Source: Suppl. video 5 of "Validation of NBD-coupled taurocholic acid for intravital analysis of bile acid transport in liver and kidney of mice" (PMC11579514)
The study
The authors attach a small fluorophore (NBD) to the bile acid taurocholic acid, giving 3β-NBD-TCA. They compare its transport with that of the radiolabelled bile acid in cultured cells, then follow it by two-photon microscopy in livers and kidneys of living, anaesthetised mice, with or without particular bile acid carriers.

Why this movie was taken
It shows the kidney of an mOatp1a/1b cluster knockout mouse, which lacks one family of liver uptake carriers. It is the condition without Myrcludex B, an inhibitor of another liver carrier, Ntcp. Green is 3β-NBD-TCA, injected into the tail vein (100 µg per mouse) a few seconds after recording starts. Red is TMRE, a mitochondrial membrane potential marker that shows tubular epithelial cells; blue is Hoechst 33258, marking nuclei. Red and blue together can look pink. The authors measure peritubular capillaries, tubular lumen and tubular epithelial cells. Single panel; printed clock 0.0 to 41.0 min over 142 frames; scale bar 50 µm.

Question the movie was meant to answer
In this mouse, does the fluorescent bile acid appear in the kidney, and if so where, when and for how long?

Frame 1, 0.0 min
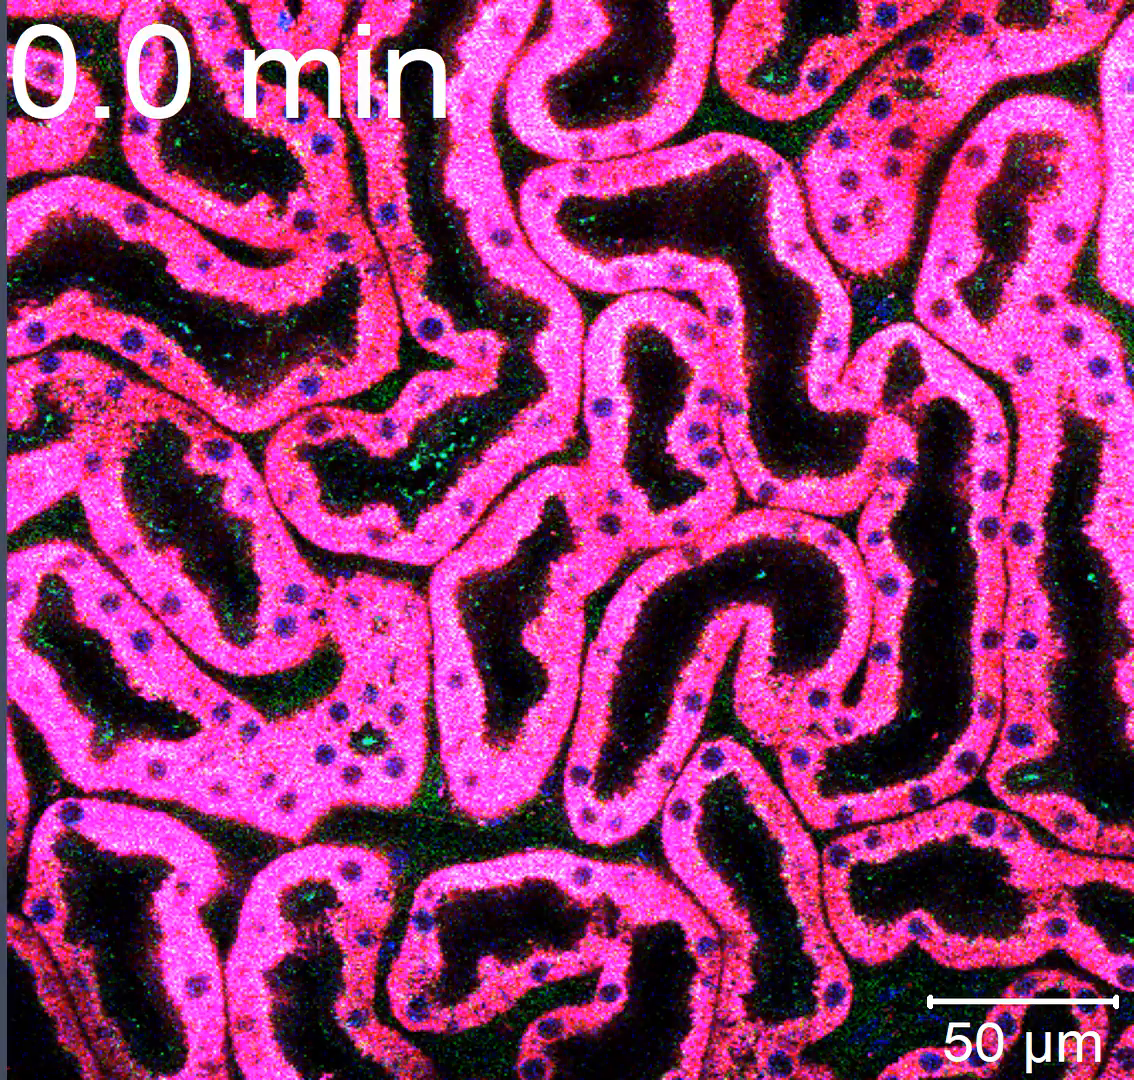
This is the living renal cortex just before the bile acid arrives. Epithelial tubules, most of them probably proximal, coil closely together with peritubular capillaries running between them. Normally, plasma filtered at the glomeruli flows through the tubule lumens, while the epithelium reclaims solutes and returns them to the capillaries, powered by its mitochondria. The liver removes most bile acids from blood through Ntcp and Oatps; what escapes can reach the kidney, where albumin binding limits filtration. From other work, proximal cells recover filtered bile acids through apical Asbt and export them basolaterally through Ostα/β. This mouse lacks the Oatp1a/1b carriers but its Ntcp is not inhibited, so the experiment asks how much 3β-NBD-TCA spills over to the kidney, and whether it stays in blood, enters cells or reaches the urine.

At present the epithelium looks healthy: strong TMRE signal throughout the cytoplasm reports polarised mitochondria, Hoechst marks round, regularly spaced nuclei, and the lumens are wide open, consistent with ongoing filtration. The capillaries carry only a faint NBD-channel haze, and the lumens hold scattered specks. With injection still to come, these are probably autofluorescence and detector noise, giving the baseline for judging the tracer's arrival.

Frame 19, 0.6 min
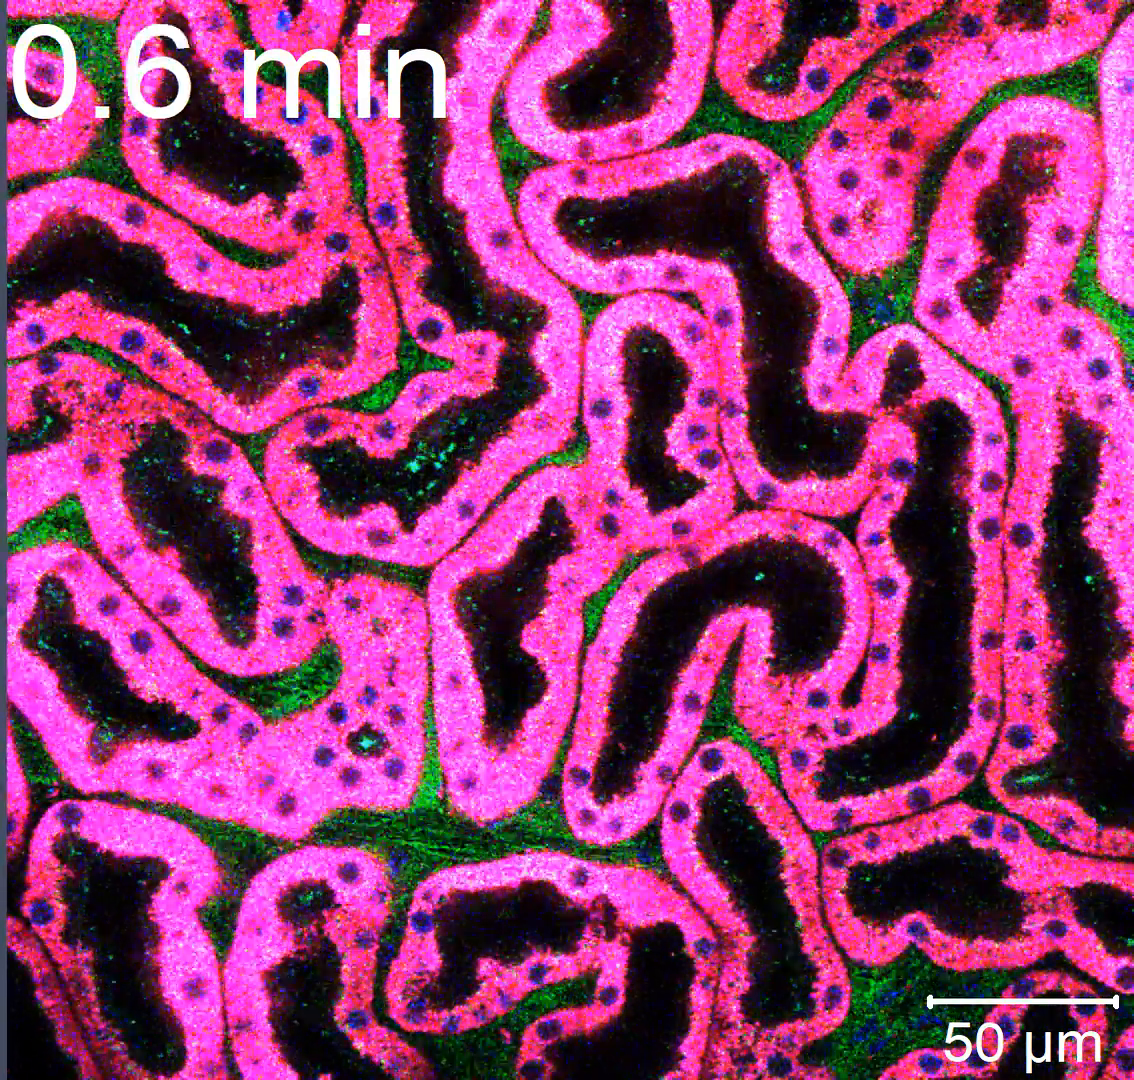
The bile acid has reached the kidney through the blood. Peritubular capillaries stay at baseline until about 0.2 min, fill with 3β-NBD-TCA through most of the cortex at 0.3–0.4 min, peak, then settle about a quarter lower and hold. The peak is probably the barely diluted bolus on its first pass, and the plateau the tracer once mixed with the rest of the blood. So part of the dose reaches the renal arteries before the liver can clear it, despite uninhibited Ntcp; first passage alone could explain this, so it does not yet show the effect of losing Oatp1a/1b. Dark streaks along the wider capillaries are probably flowing red cells that exclude the tracer. A smooth, brighter wedge between neighbouring tubules fills in step with the wide capillary beside it and shares its brief peak, which favours cell-poor plasma over interstitial fluid, where the rise should lag and be blunted.

The epithelium shows no detectable uptake across its basal side, and TMRE remains strong. The lumens gain no tracer either: their specks were there beforehand. Albumin binding probably slows filtration, and any filtrate is still dilute or has yet to reach these segments.

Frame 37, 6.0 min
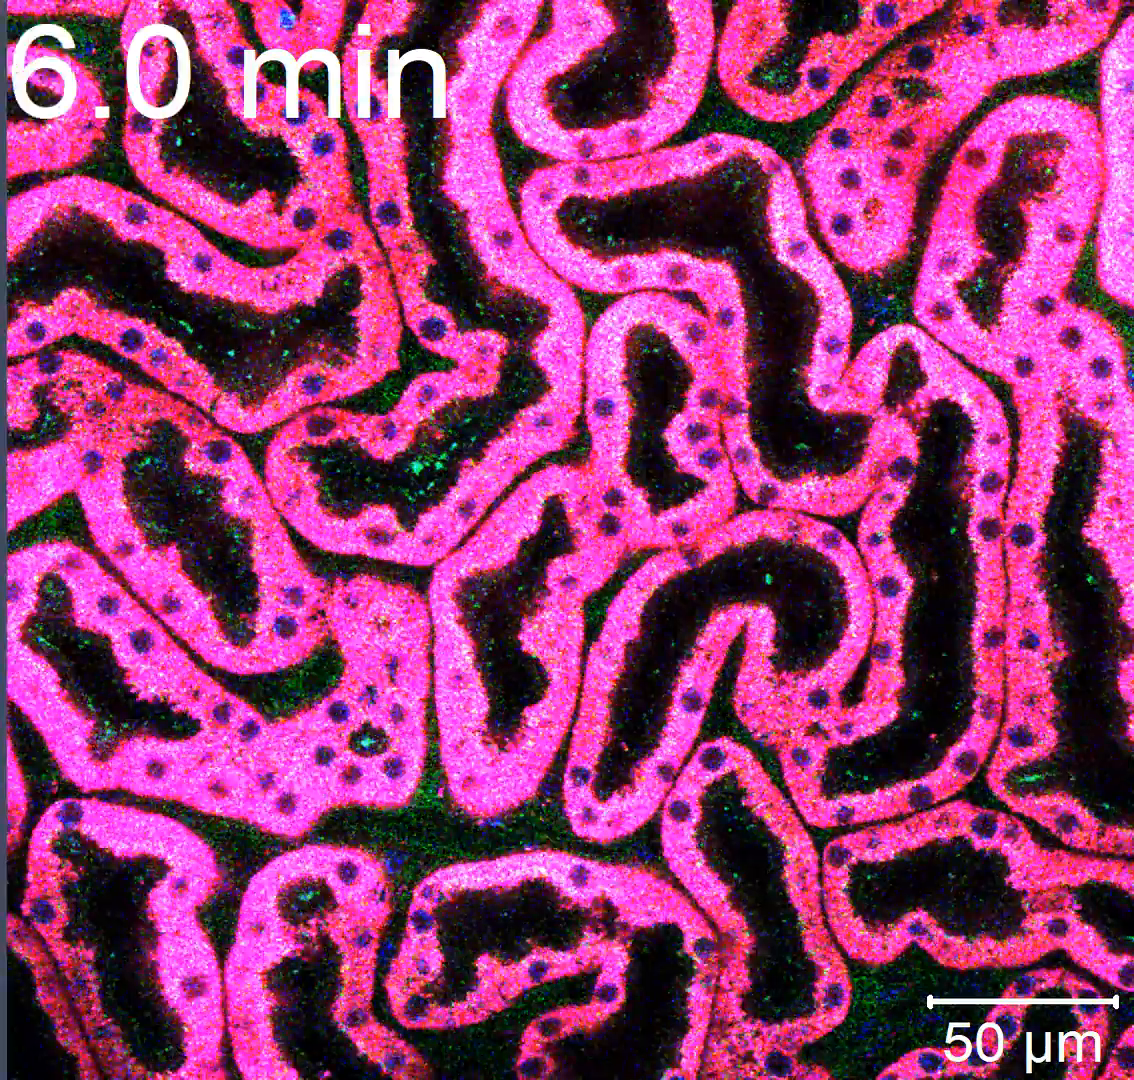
The blood is now losing its 3β-NBD-TCA, and the kidney does not appear to be where most of it goes. The peritubular capillaries hold their plateau to about 1.3 min, then fade with a half-life of about 2 min, leaving roughly 15% of the added signal at 6.0 min. Fresh blood constantly replaces what is imaged, so bleaching is an unlikely cause. Hepatocytes are probably extracting the bile acid through uninhibited Ntcp: in the study's liver recording of an untreated Oatp1a/1b knockout mouse they fill over these same minutes. The missing carriers may matter little for this tracer, since mouse Ntcp transports it but human OATP1B1 and OATP1B3 do not [PMC12169615]; the mouse Oatps were not tested there.

The wedges between tubules fade along with the capillaries, so their tracer exchanges readily with the circulation and is not trapped.

From about 2 min the luminal border of most tubules gains a faint, diffuse NBD-channel signal, about a fifth above its starting level by 3–6 min, and the cytoplasm gains a few percent. This lags the blood by a minute or two, with almost no matching gain in the Hoechst channel, as a trace of filtered bile acid caught at the brush border would. It is near the detection limit, and slower sampling began just beforehand, so I hold this loosely. Luminal specks do not increase clearly.

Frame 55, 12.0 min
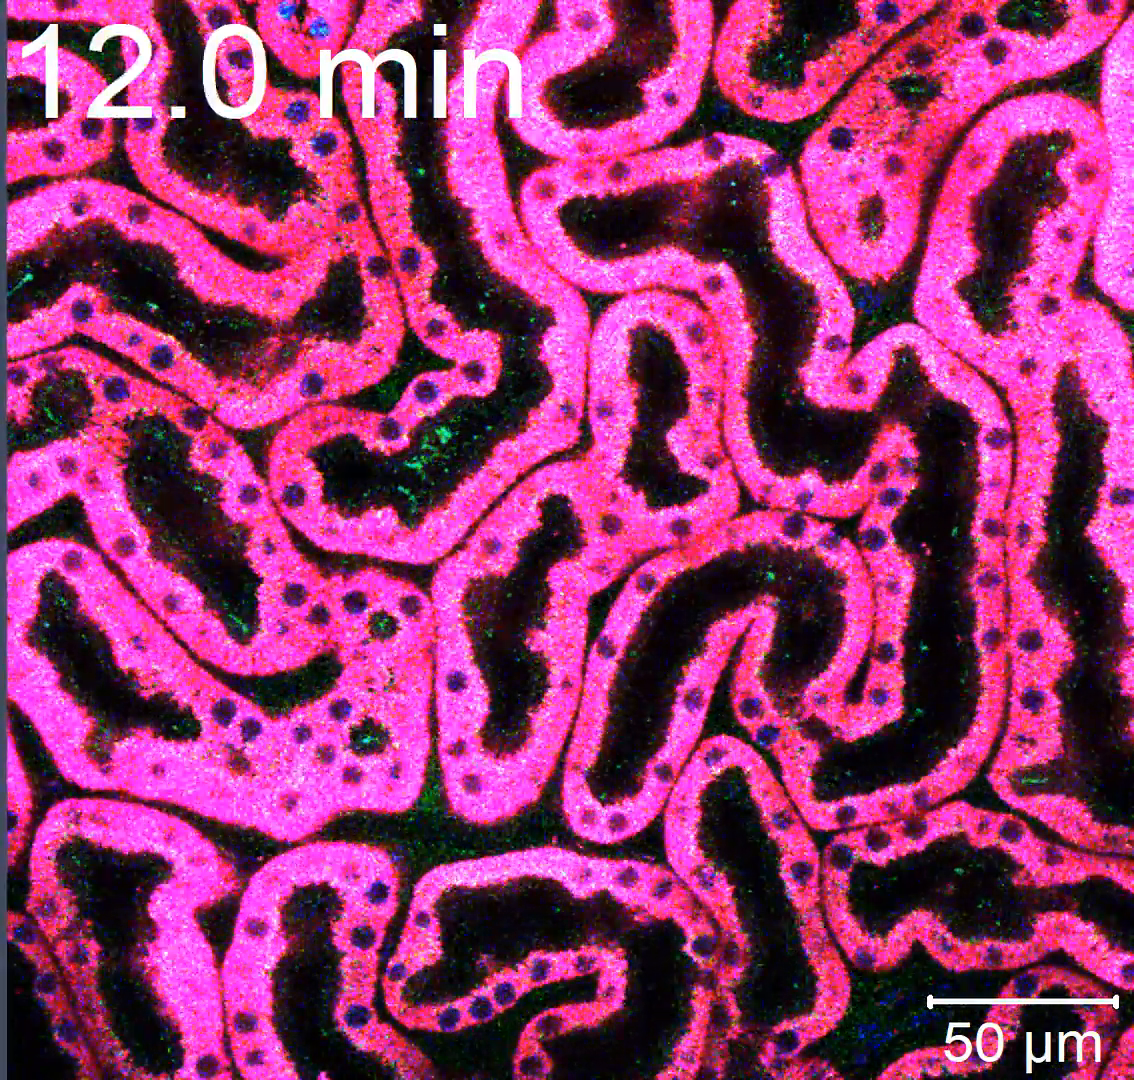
The circulation is finishing its clearance of 3β-NBD-TCA. The small excess left at 6 min is gone from most peritubular capillaries by about 8 min, and the capillaries and the wedges between tubules are then no brighter than before injection. The whole loss fits one fast process with a half-life near 2 min, with no slow tail that would show tracer leaking back from tissues or from albumin. Another fluorescent bile acid, cholyl-lysyl-fluorescein, leaves mouse glomerular capillaries with a half-life of 2.3 min [PMC5316407].

The faint gain along the luminal borders persists after the blood has cleared, so it is not simply scattered light from bright capillaries. If it is tracer, a little filtered bile acid is being held at the brush border. The open centres of the lumens stay dark, and no stream of labelled urine appears. The specks largely keep their places for minutes, including a cluster in one tubule and a lone point in a curved one. Dissolved bile acid would move with the filtrate, so these are more likely autofluorescent material retained in the lumen.

The epithelium keeps strong TMRE signal, and its slight gain in the NBD channel fades. The imaged plane shifts noticeably between about 8 and 12 min, so nuclei and a small luminal opening that appear reflect focus rather than cell movement, and small signal changes across this step are uncertain.

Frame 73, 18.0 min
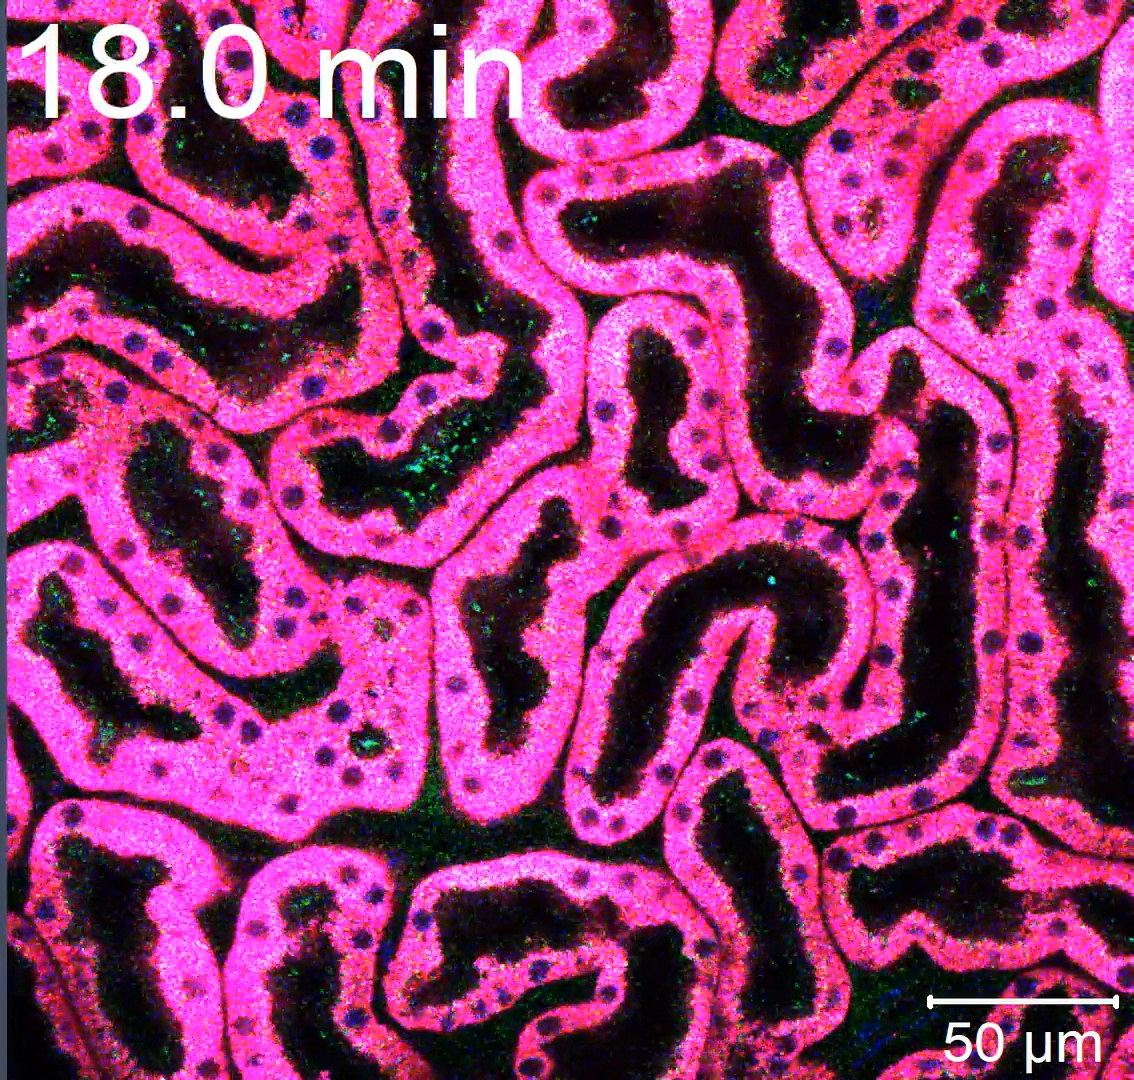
The kidney has reached a near-steady state: its blood holds no detectable excess of 3β-NBD-TCA. From 12 to 18 min the peritubular capillaries and the wedges between tubules stay at or slightly below their pre-injection haze. Little tracer therefore appears to be re-entering the blood, or else its return is balanced by continued removal, probably by the liver.

The faint gain along the luminal borders stays level, neither building up nor washing out clearly, so any bile acid held at the brush border remains a trace. Specks look slightly more numerous in a few tubules, but the gain barely exceeds their flicker and could come from focal drift, which also brings different nuclei into view. The main cluster stays in place and appears in the Hoechst channel as well as the NBD channel, favouring autofluorescence over tracer.

The epithelium keeps strong TMRE signal, so its mitochondria have not broadly lost polarisation. The signal is displayed at its ceiling over most of the cytoplasm, so a partial loss could go unseen. The cells show no clear accumulation of the bile acid.

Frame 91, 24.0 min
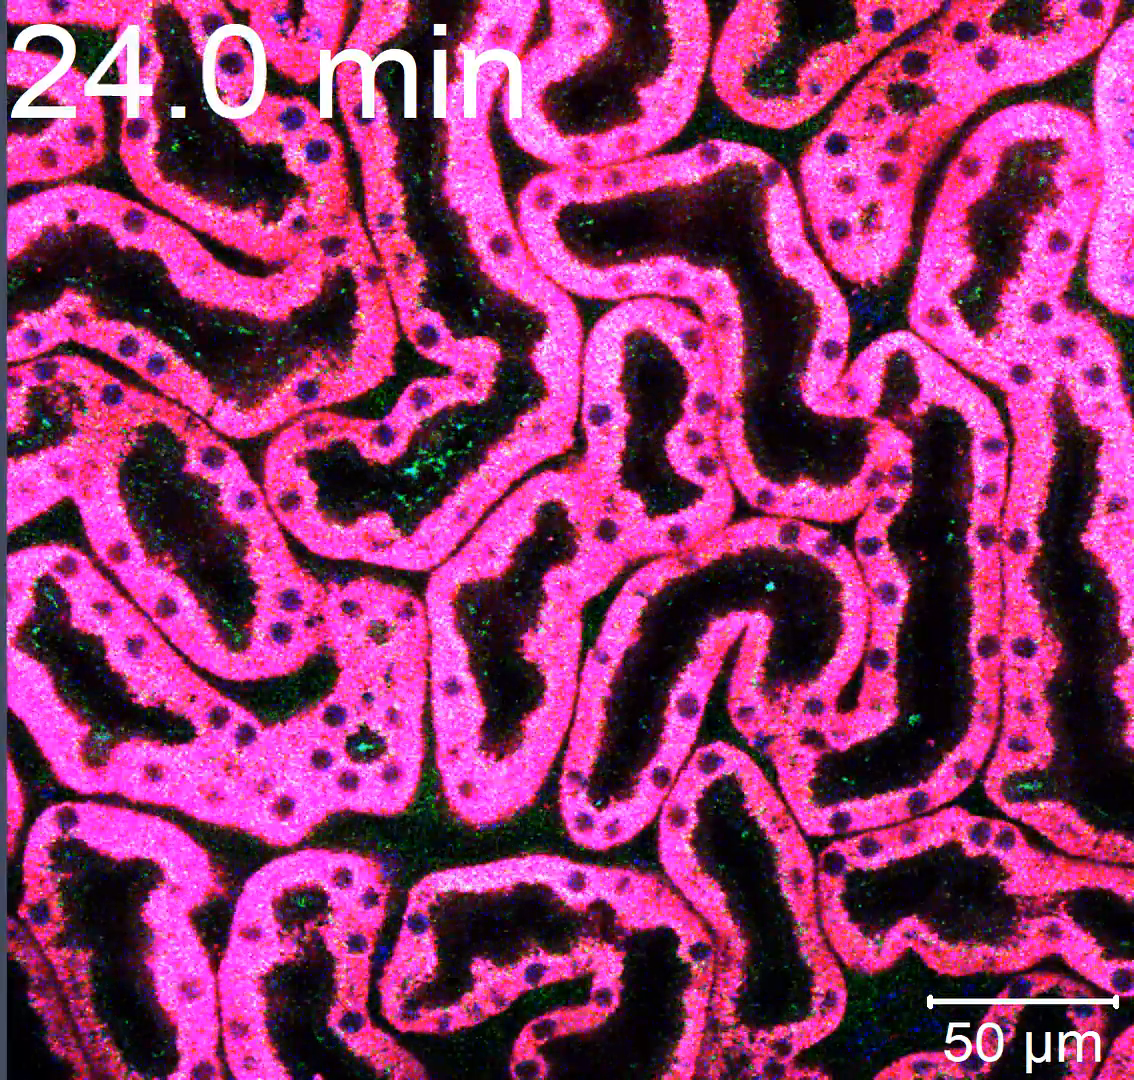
The kidney stays in its near-steady state, with no delayed wave of bile acid into blood, tissue or urine. From 18 to 24 min the peritubular capillaries and the wedges between tubules remain at their pre-injection level, so the blood holds no 3β-NBD-TCA that can be told from background.

The faint gain along the luminal borders declines after about 20 min, most of it lost by 24 min. A trace of bile acid being reabsorbed or washed onward would do this, but the plane also shifts near 20 min, so the decline is weak evidence. The lumen centres remain dark apart from the same specks, including the main cluster and the lone point in the curved tubule. Late arrival can no longer explain this: cholyl-lysyl-fluorescein enters the tubules quickly and is concentrated in distal tubules about 9 min after injection [PMC5316407]. More likely little tracer is filtered, because it binds albumin and is cleared fast, and the epithelium may recapture most of the rest. Bile-duct-ligated mice infused with taurocholate did not increase urinary bile salts unless they lacked Asbt [PMC9494276].

TMRE signal and the open lumens give no sign of gross tubular injury.

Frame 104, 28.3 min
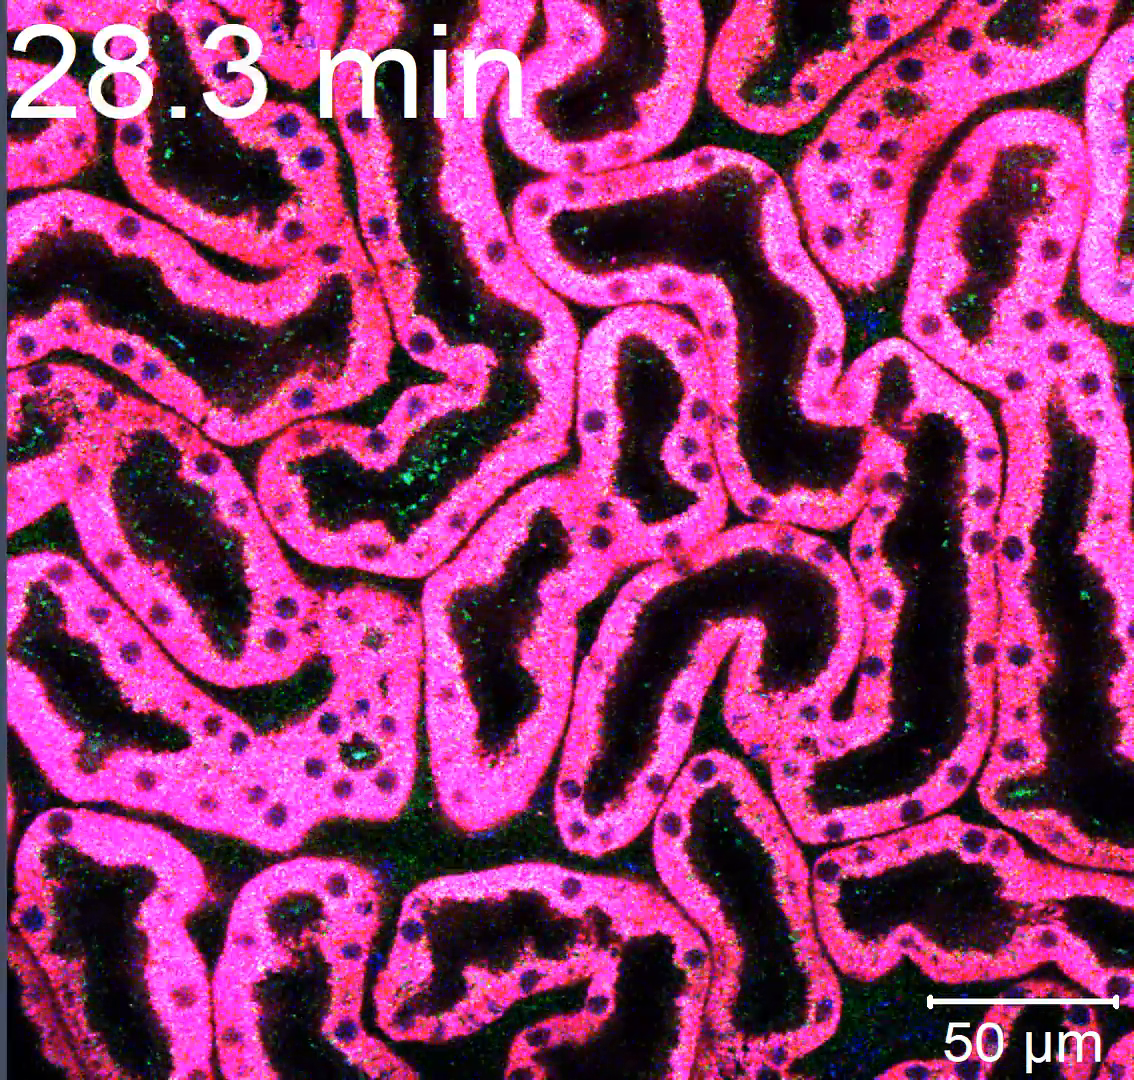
The kidney remains in its near-steady state and shows no late return of bile acid: from 24 to 28.3 min the peritubular capillaries and the wedges between tubules stay no brighter than before injection. If the liver is passing 3β-NBD-TCA into bile, as it does with natural bile acids, and the intestine is recycling it, too little has come back to raise the level in renal blood by now.

The lumens gain no diffuse tracer; the faint excess along their borders is nearly back to its starting level. The main cluster and the speck inside the small, nearly closed lumen of a tubule cut close to its wall stay put, but the lone point in the curved tubule drops out of view between 26.0 and 26.7 min. It may have detached and been carried off by filtrate, or left the focal plane, since the tissue also shifts slightly; one lost speck is not evidence of excretion.

Epithelial TMRE signal stays strong, with no visible accumulation of bile acid.

